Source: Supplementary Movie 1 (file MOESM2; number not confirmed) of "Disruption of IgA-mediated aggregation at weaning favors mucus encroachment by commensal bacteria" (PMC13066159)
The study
The authors place small droplets of purified intestinal mucus from suckling or weaned piglets in a 100 µm-deep sealed microfluidic chamber, surround them with a suspension of motile Escherichia coli, and image how the bacteria behave inside, outside and at the edge of the mucus. They also test mucus supernatants and IgA purified from human breast milk.

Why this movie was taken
The file has no descriptive caption and the text does not cite it. It appears to be a close-up of individual bacteria in this assay; which mucus or additive was used, and whether a mucus edge is in view, is not stated. The bacteria are probably strain AD62 (K-12 derived, flagellated), which constitutively expresses eGFP in the cell body, shown here in greyscale. Flagella and mucus are not labelled. Single panel, epifluorescence. Scale bar 10 µm; the field is about 72 µm wide. No clock is printed and the frame interval is unknown; many frames are duplicates.
Question the movie was meant to answer (inferred): how do individual bacteria move, and how do they interact with one another and their surroundings over time?

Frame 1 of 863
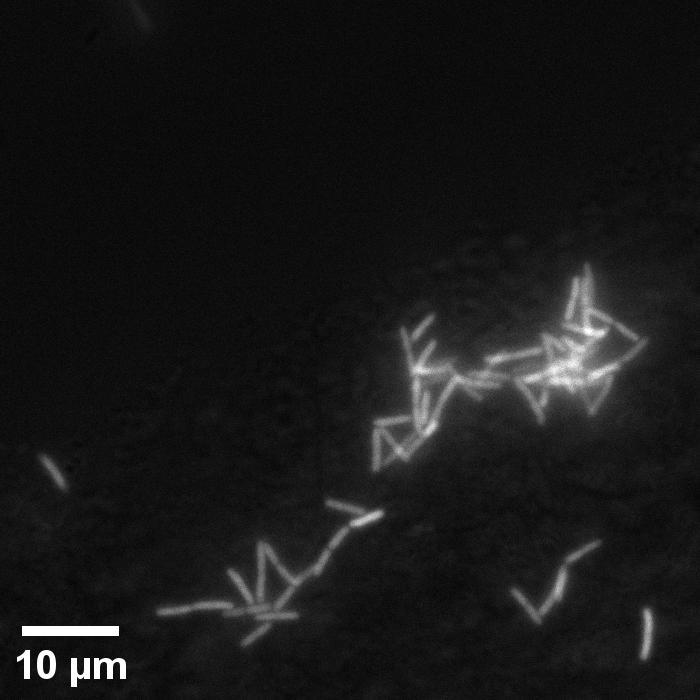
The system is a population of rod-shaped E. coli, probably carrying cytoplasmic eGFP, so the signal shows cell bodies but not the flagella that drive them. In liquid, E. coli normally swims alone: rotary motors turn the flagella into a bundle that pushes the cell forward, and brief motor reversals make it tumble and change direction. Mucus can alter this by hindering swimming, and secretory IgA and mucins can bind surface structures and crosslink cells. The assay asks how individuals move and whether they stay free or become bound.

Most cells are already aggregated: a large open cluster of several dozen rods, a smaller branched cluster and a short zigzag chain, near a few solitary cells. All the aggregates lie inside a faintly granular region that ends along a sharp oblique boundary; beyond it the field is smooth. This is probably the mucus margin, with the large cluster roughly 8–20 µm inside it and the chain deeper, although mucus is unlabelled. Many rods, about 3–5 µm long, meet at or near their poles at sharp angles, forming chains and triangles. In P. aeruginosa, polymer depletion stacks cells side by side whereas bridging gives disorganized clumps [PMC8406328], so localized adhesion fits better here. IgA or mucus crosslinks, or incompletely separated daughters, could supply it. One frame cannot show whether cells are swimming, drifting or stuck.

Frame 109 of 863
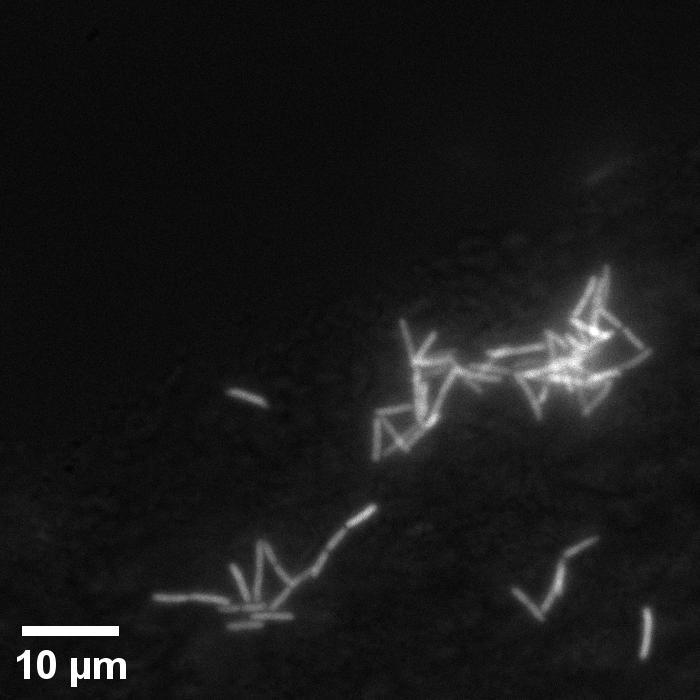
The aggregates hold their architecture while trading cells at their margins, so contacts here differ in strength. In the small cluster, a rod joins the left arm, pivots while apparently held near one end, then is gone. The cell angled against the bright terminal rod also leaves, and another lies beside the chain only briefly. The large cluster loses one peripheral rod early. The end-to-end chain and most angled junctions persist, consistent with cells held by several bonds or with daughters still joined; the departures show that some contacts are weak or merely transient.

The junctions are also flexible: the large cluster's upper arm tilts by about 2 µm without breaking, and a rod under the small cluster swings almost parallel to its neighbour. Flexible tethers, perhaps flagella or mucus polymer, could allow this. Solitary rods come and go quickly in the smooth open region, whereas the zigzag chain only rocks and its lone neighbour stays still, both deep in the granular region. Mucus or the chamber surface probably holds them, so their stillness says little about flow in the open liquid. No growth or division is evident.

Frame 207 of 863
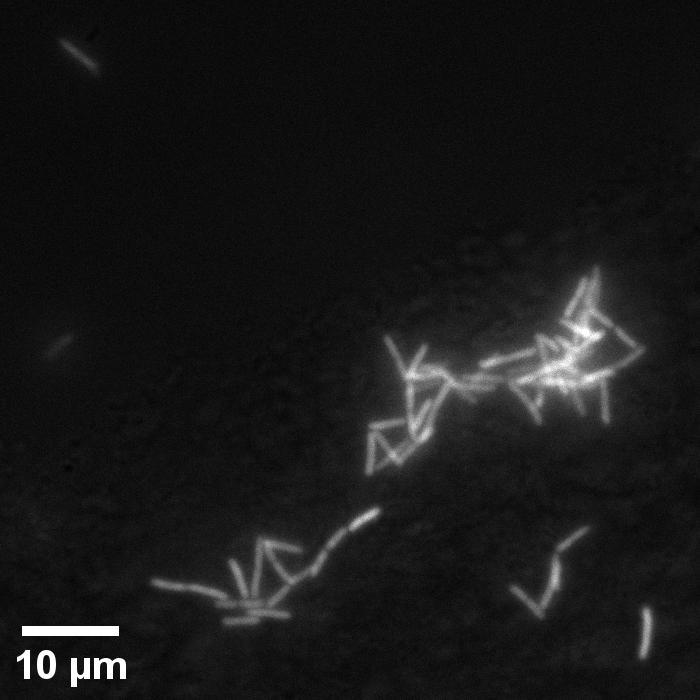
Passing cells are being caught by one end, swivelling, and then mostly being lost. A rod meets the small cluster near the bright terminal cell, swings first one way and then back, and leaves. Another, possibly the same cell, appears at the apex of the inverted V and sweeps from outward-pointing to roughly level, still attached now. A third stays only briefly at the large cluster's neck. Restraint near a pole with free rotation suggests a flexible, short-reach link, such as an antibody- or mucus-bridged flagellum. Brownian motion or the cell's own flagella could drive the swing; which of these acts is unresolved.

Established members hinge too: the narrow pair beneath the large cluster splays open without either cell leaving. The large cluster's left arm sinks about 2 µm while its right tip moves less than 1 µm, so the cluster bends or turns slightly. The lone rod beside the zigzag chain stays fixed, probably held by the surrounding mucus or by the chamber surface.

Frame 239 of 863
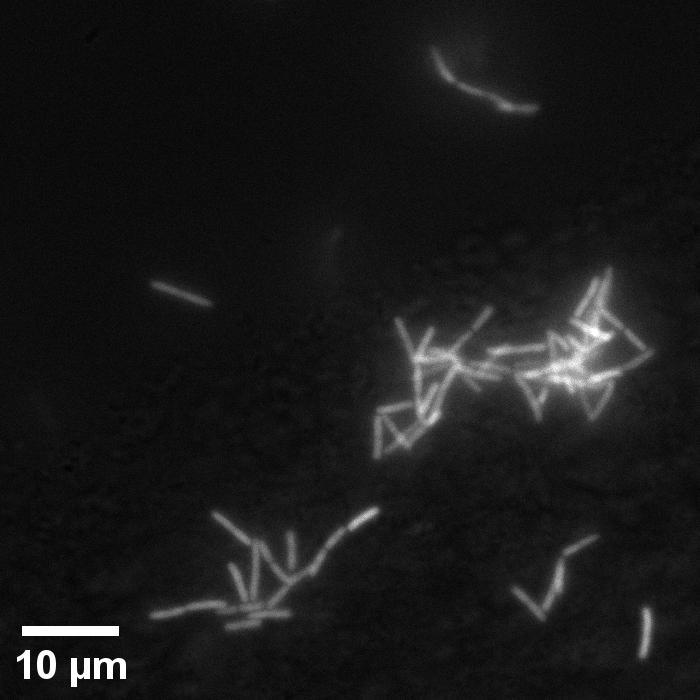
The large cluster is now both recruiting cells and closing new contacts, which shows how its open triangles can arise. A free rod nears the neck, binds by one end, swings toward upright and back, and is still held at the end. Meanwhile two rods hanging beneath the right side bring their free tips together, and the resulting V persists. This pole-to-pole joining of existing members supports adhesion and weakens incomplete daughter separation as the sole explanation; IgA or mucus bridging remains a guess.

A multicellular clump also enters the open region, first branched, then resembling a curved chain. If it is one clump, it is turning or flexing, so some aggregates remain suspended and could merge with others.

The small cluster gains a cell late. Its left arm hinges about 3 µm and its apex rod swings outward and back. A solitary rod then arrives from the left; next, a longer rod points left from the apex while a rod of about the apex rod's length stands at the opposite foot of the inverted V. The newcomer has probably taken the apex while the earlier rod moved to a neighbouring junction, so a bound cell may exchange partners.

The large cluster's left arm rises again, indicating rocking rather than steady sinking. The zigzag chain moves mainly at its upper end, so its lower end is probably anchored.

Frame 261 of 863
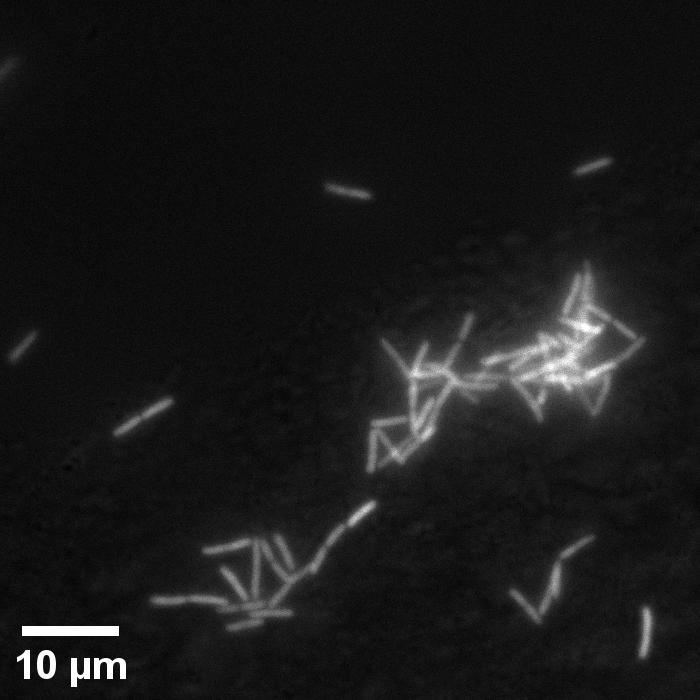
Encounter alone does not guarantee capture. Single rods come within a few micrometres of the large cluster's left arm, but none is retained, and the curved multicellular chain leaves the field without merging. One rod, about 7 µm long with a waist at mid-length, then travels away from the cluster roughly along its own axis, covering over 20 µm. It is probably a dividing cell or an unseparated pair still swimming, so incomplete separation may supply some end-to-end links alongside adhesion.

The large cluster keeps its junctions, including the newly closed V, while turning by several degrees: its left arm sinks, its right tip rises and its top shifts sideways about 2 µm. It therefore behaves as a connected, loosely held body, turned by thermal motion or by its members' flagella. In the small cluster, the apex rod swings repeatedly between raised and level without detaching, consistent with a flexible tether. The zigzag chain and lone rod barely move, consistent with anchoring.

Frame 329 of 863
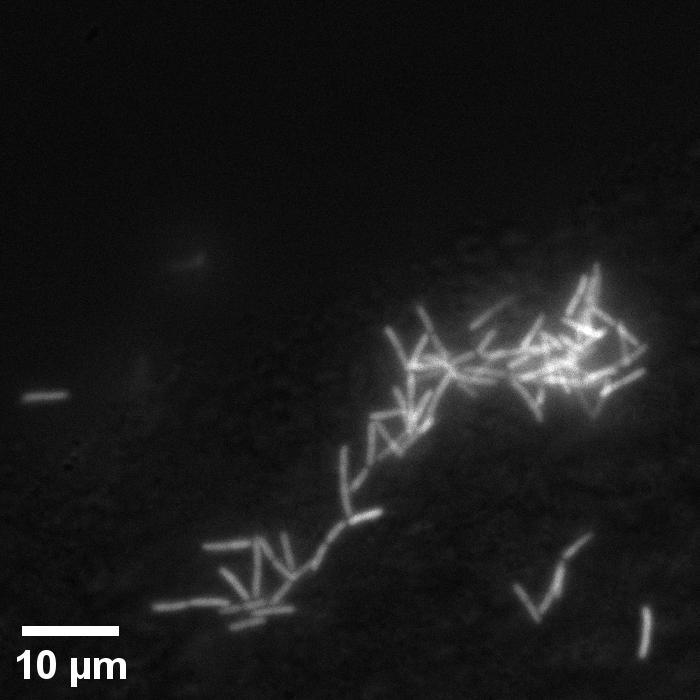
Newly captured swimmers are now reaching from one main aggregate to the other, so clusters can grow by bridging as well as by adding cells one at a time. One rod first attaches at the base of the small cluster's bright terminal cell, then a second joins it to form a V. Both pivot until the second appears to meet the lower corner of the large cluster, while the terminal cell swings nearly level. Joining arrivals makes incomplete division unlikely for these links and favours adhesion, though the molecule remains unknown. Matching focus suggests contact; only shared movement would prove a bond, and this contact comes at the very end.

The large cluster also retains new rods at its neck, lower right edge and left arm, so here capture outpaces loss. The rod captured earlier at the neck swings across toward the left arm and then holds its new angle, perhaps restrained by a second contact.

The waisted long cell, which had swum into the granular margin, now stays parked there for most of the interval while only rocking. Another rod briefly meets its end, and later the long cell is gone. Mucus or the surface can therefore hold a swimming cell temporarily, even away from an aggregate.

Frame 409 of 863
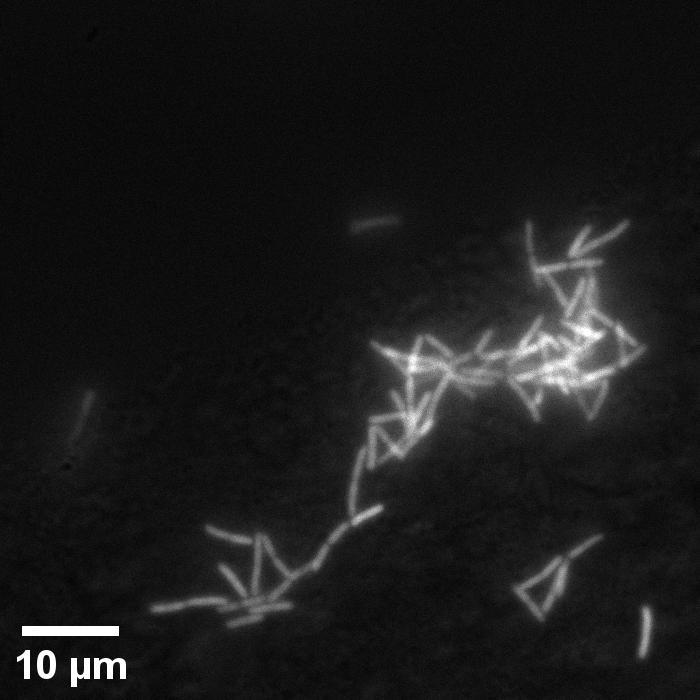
Both clusters and the zigzag chain are building closed loops, probably because a rod held at one end can swing until its other end finds a second partner. The zigzag chain, open for most of the interval, is first approached at its upper end by a solitary rod; soon afterwards one rod spans two of its junctions, and the triangle persists. Swimmers can therefore reach this far into the granular region. A pre-linked pair is caught by the large cluster's upper arm and bends at its joint. Another pair nearby is probably the one then bound there, which closes a loop with the arm, and a V of rods joins last. Recruitment of linked cells makes growth faster than one-by-one capture.

Bridging between the two main clusters takes repeated attempts. The V link breaks soon after forming. A short rod later again reaches from the middle of the upright rod toward the large cluster's lower corner, pivots for a while and ends up hanging from that corner before leaving. The upright rod itself finally leans over and appears to meet the large cluster. Loss continues too: a rod goes from the small cluster, and one is shed from the large cluster's lower right edge. Multiple contacts probably stabilise retained cells, whatever the linker.

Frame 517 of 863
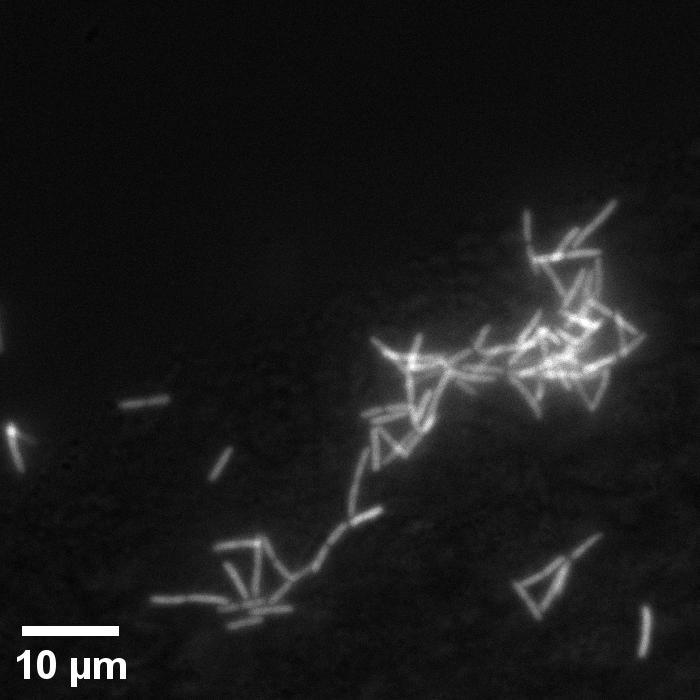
The large cluster keeps its framework while remodelling loops, showing that a closed loop can open, close again and still be lost. At the apex of its left arm, the rod closing a triangle holds both contacts for just over half the interval. One end then lets go and the rod swings outward on its remaining hinge, returns to reclose the triangle briefly, opens again and finally leaves its partner standing free. Retention by one contact gave the cell a second chance to bind, so multiple contacts may delay loss without preventing it. In the upper arm, the recently joined V folds closer to the crossbar and stays, while a side rod appears to meet the crossbar's free end. Both probably pivot on flexible links.

Two visitors bind end to end and leave: one at the tip of the V, the other on a short rod beneath the left arm, which ends up lying beside its neighbour. Adding on at a single free end therefore seems weak.

The rod between the two main clusters remains upright throughout, and its upper end follows the large cluster's lower corner in step through excursions of about 1 µm while its base moves much less. This bridge is therefore probably a real attachment. Linked pairs drift or swim past alongside single cells, providing preassembled recruits. The triangular former zigzag chain keeps its shape.

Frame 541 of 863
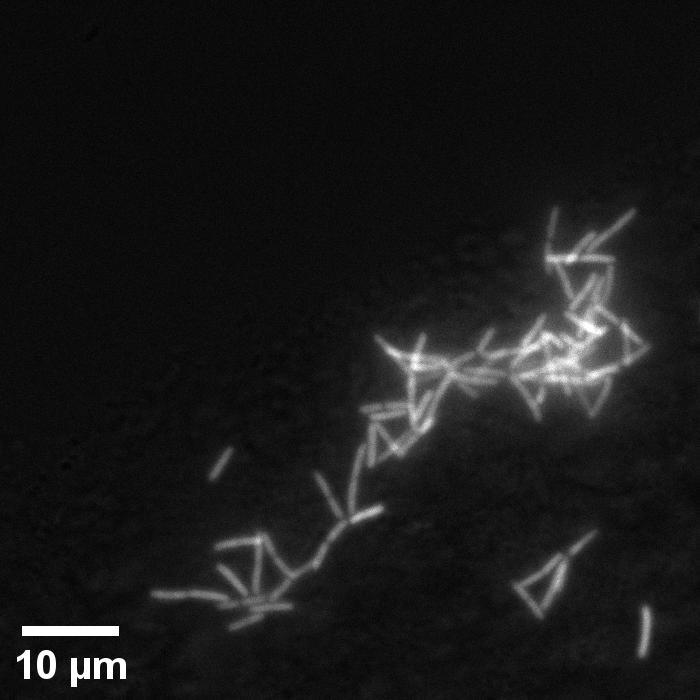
The bridge between the two main clusters has become a capture site. A solitary rod to the left first moves toward it, then is gone as a rod of similar length (about 5 µm) appears, attached by one end where the bridge rod meets the bright terminal cell. It is probably the same cell. It stays for the rest of the interval, pivoting modestly with its other end free. Earlier arrivals bound to a single free end were lost, so a junction where several poles meet may offer more binding sites, whatever the linker; one short interval cannot establish that it is more stable.

The bridge stays intact while the large cluster's upper arm sways, finally leaning about 2 µm away from the small cluster. The cluster's lower corner barely moves, so this hardly tests the bridge's strength. A short solitary rod near the small cluster rocks in place, well inside the granular region, consistent with being held by mucus or tethered to the chamber surface. Other visitors pass without binding, and the triangular chain is unchanged.

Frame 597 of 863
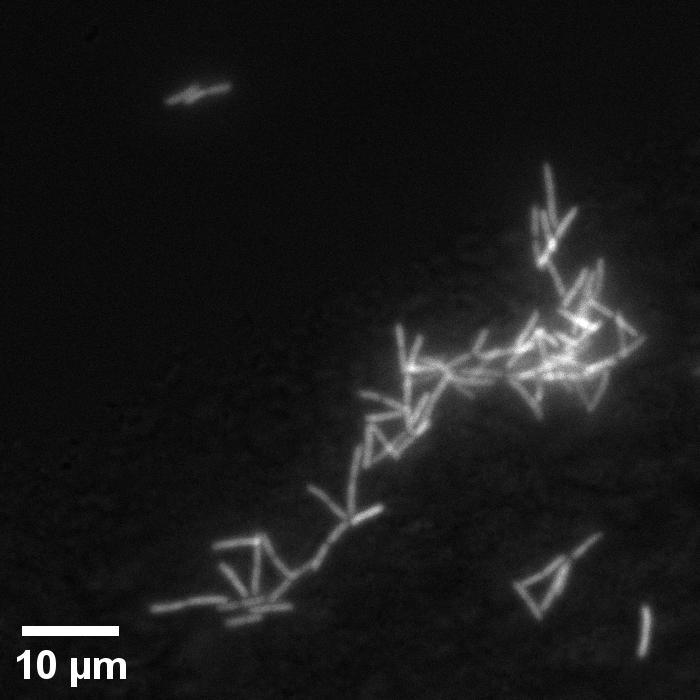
The large cluster's upper arm is losing one of its two supports and folding about the one that remains. The contact between the side rod and the crossbar is intact at first, opens and recloses twice, then stays open from about mid-interval. The crossbar, free at that end, tilts in uneven steps and partial returns before ending about 60° up, carrying the attached V until it lies close to the upright rod. Repeated opening and reclosing shows a reversible bond between poles that stay within reach. The back-and-forth motion argues against a single elastic recoil; Brownian motion or flagellar thrust on a flexible hinge is more likely. While closed, the contact had been restraining the arm.

The bridge persists. The rod bound beside it briefly appears about 4 µm off the junction, then a similar rod is attached there again. A flagellum-length tether could do this, but so could detachment and rebinding or replacement, so my suggestion that this site holds cells better remains untested.

The short rod that had rocked in place near the small cluster turns, moves off and is gone, so its hold was temporary. The left arm's apex rod also pivots upright. Single swimmers and linked groups visit without capture, and the triangular chain is unchanged.

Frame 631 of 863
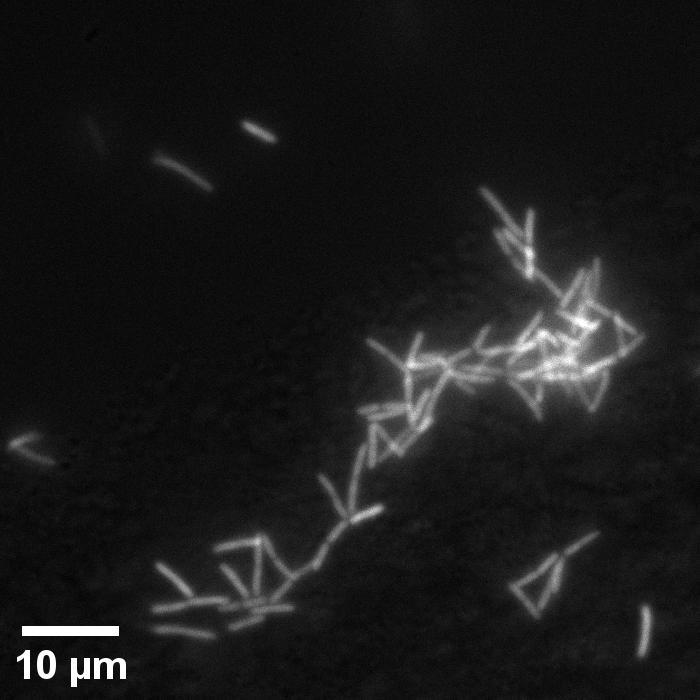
The upper arm of the large cluster now swings as a linked unit. Its topmost rod and the shorter rods below turn together by roughly 30° away from the main body and stay joined, while the single rod at the base of the arm tilts less. Much of the turn comes early, followed by back-and-forth wavering. A multi-rod lever on a flexible basal hinge would behave this way, driven by Brownian motion or flagellar thrust.

The left arm's free apex rod also falls outward by about 45°, and a rod below it folds beside its neighbour.

Capture continues in the small cluster. A swimmer appears about 3 µm from the left arm, then docks by one pole where two rods meet end to end and stays. This adds modest support for junctions as favoured capture sites, whatever the linker. Another rod lies beneath that arm at the end, its attachment unproven.

The bridge and the rod beside it hold, and the triangular chain is unchanged.

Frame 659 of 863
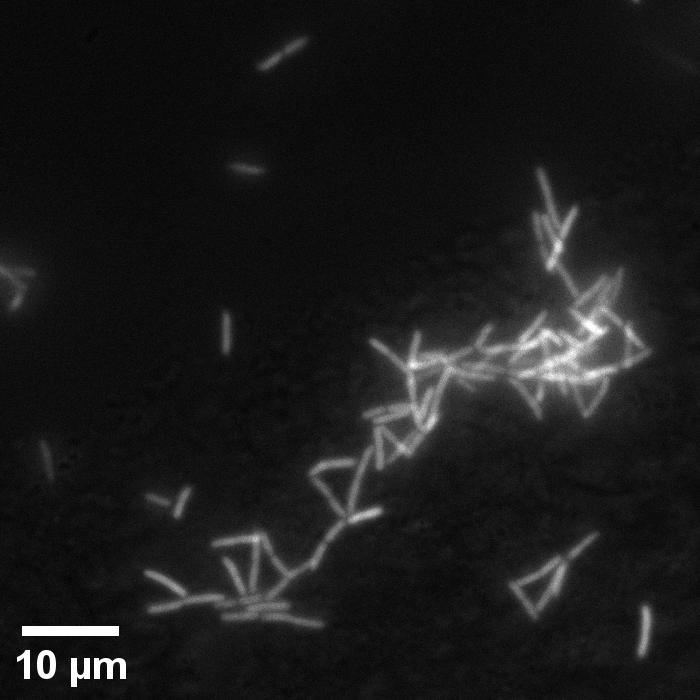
The bridge is gaining a second span. A single swimmer appears a few micrometres from it late in the interval. A similar rod, probably the same cell, then joins the free tip of the rod beside the bridge and lies nearly level, its far end almost touching the bridge rod. This nearly closes a triangle, though contact at that end is unproven.

Capture by one pole remains reversible elsewhere. A swimmer docks on the neck of the large cluster, pivots from shallow to steep and is lost; another briefly meets a free rod tip on the left arm. The rod beneath the small cluster's left arm was not firmly bound, since it or a similar cell sits apart farther along, then probably joins a peripheral rod end to end.

The upper arm swings upright, falls outward and rises again, its basal rod tilting too. The large cluster's right end finally shifts about 2 µm while its left barely moves, so the framework bends. These reversals fit Brownian or flagellar forcing.

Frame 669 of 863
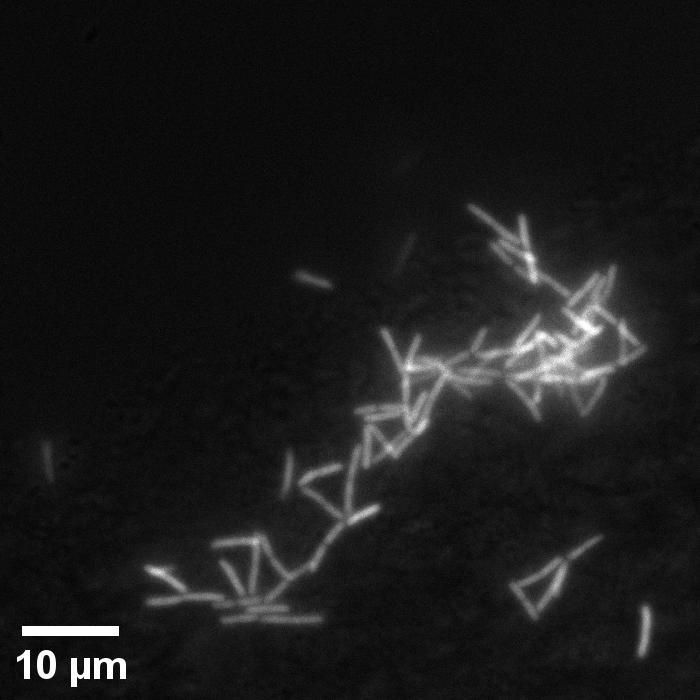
The bridge's mechanical coupling shows in one large step. Late in the interval the large cluster's lower left part shifts about 1 µm toward the small cluster's side, and the bridge rod's upper end moves with it by the same amount while its base moves less. The small cluster and triangular chain do not share this step, so it is not field drift. Shared movement on this scale supports real attachment, though it does not reveal the linker.

The second span has not closed. Its free end swings away from the bridge rod, then partly back, while its other end stays joined, so the near-contact was probably a passing orientation.

At the small cluster's left arm tip, a short, foreshortened rod appears, pivots and ends against the tip rod, probably a newly captured swimmer. Another rod lingers beside the same cluster, then moves close to the unfinished span, still free.

The upper arm swings outward, its basal rod tilting too. Its outer rods blur briefly and refocus, so the hinge allows movement in depth as well.

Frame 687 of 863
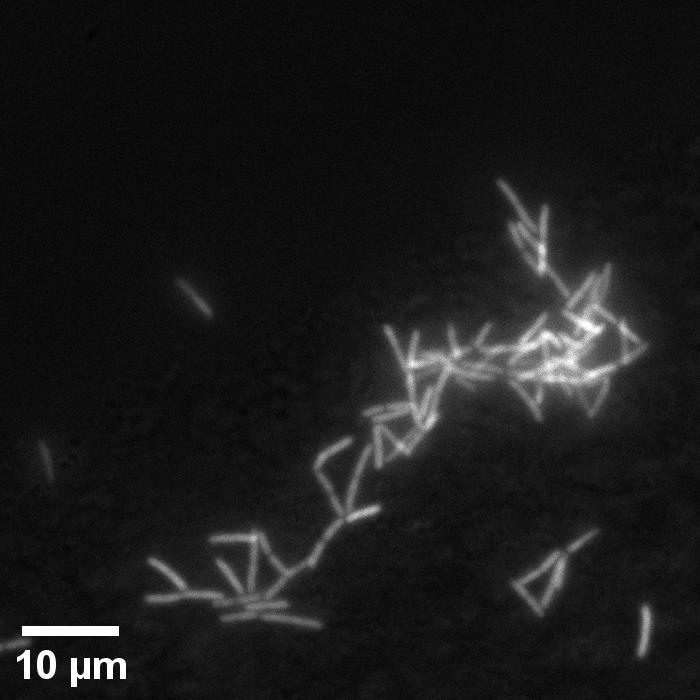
The bridge again moves with the large cluster, strengthening the case for real attachment. The cluster's lower left part shifts back about 1 µm, reversing its earlier displacement, and the bridge rod's upper end follows while its base stays nearly fixed. The incomplete second span also swings toward the bridge, but its free tip still shows a gap, so the loop remains open.

Early on, a short rod appears at the large cluster's neck, where several rods meet, and stays upright there. This probable capture adds modest support for junctions as favoured binding sites. By contrast, a rod touching the underside of the left arm's apex is soon gone, and the short rod I took as newly captured at the small cluster's left tip has also left, so that contact was transient.

The left arm's apex rod falls outward, stays down for most of the interval, then rises. The upper arm also swings back and forth without losing members, consistent with flexible links.

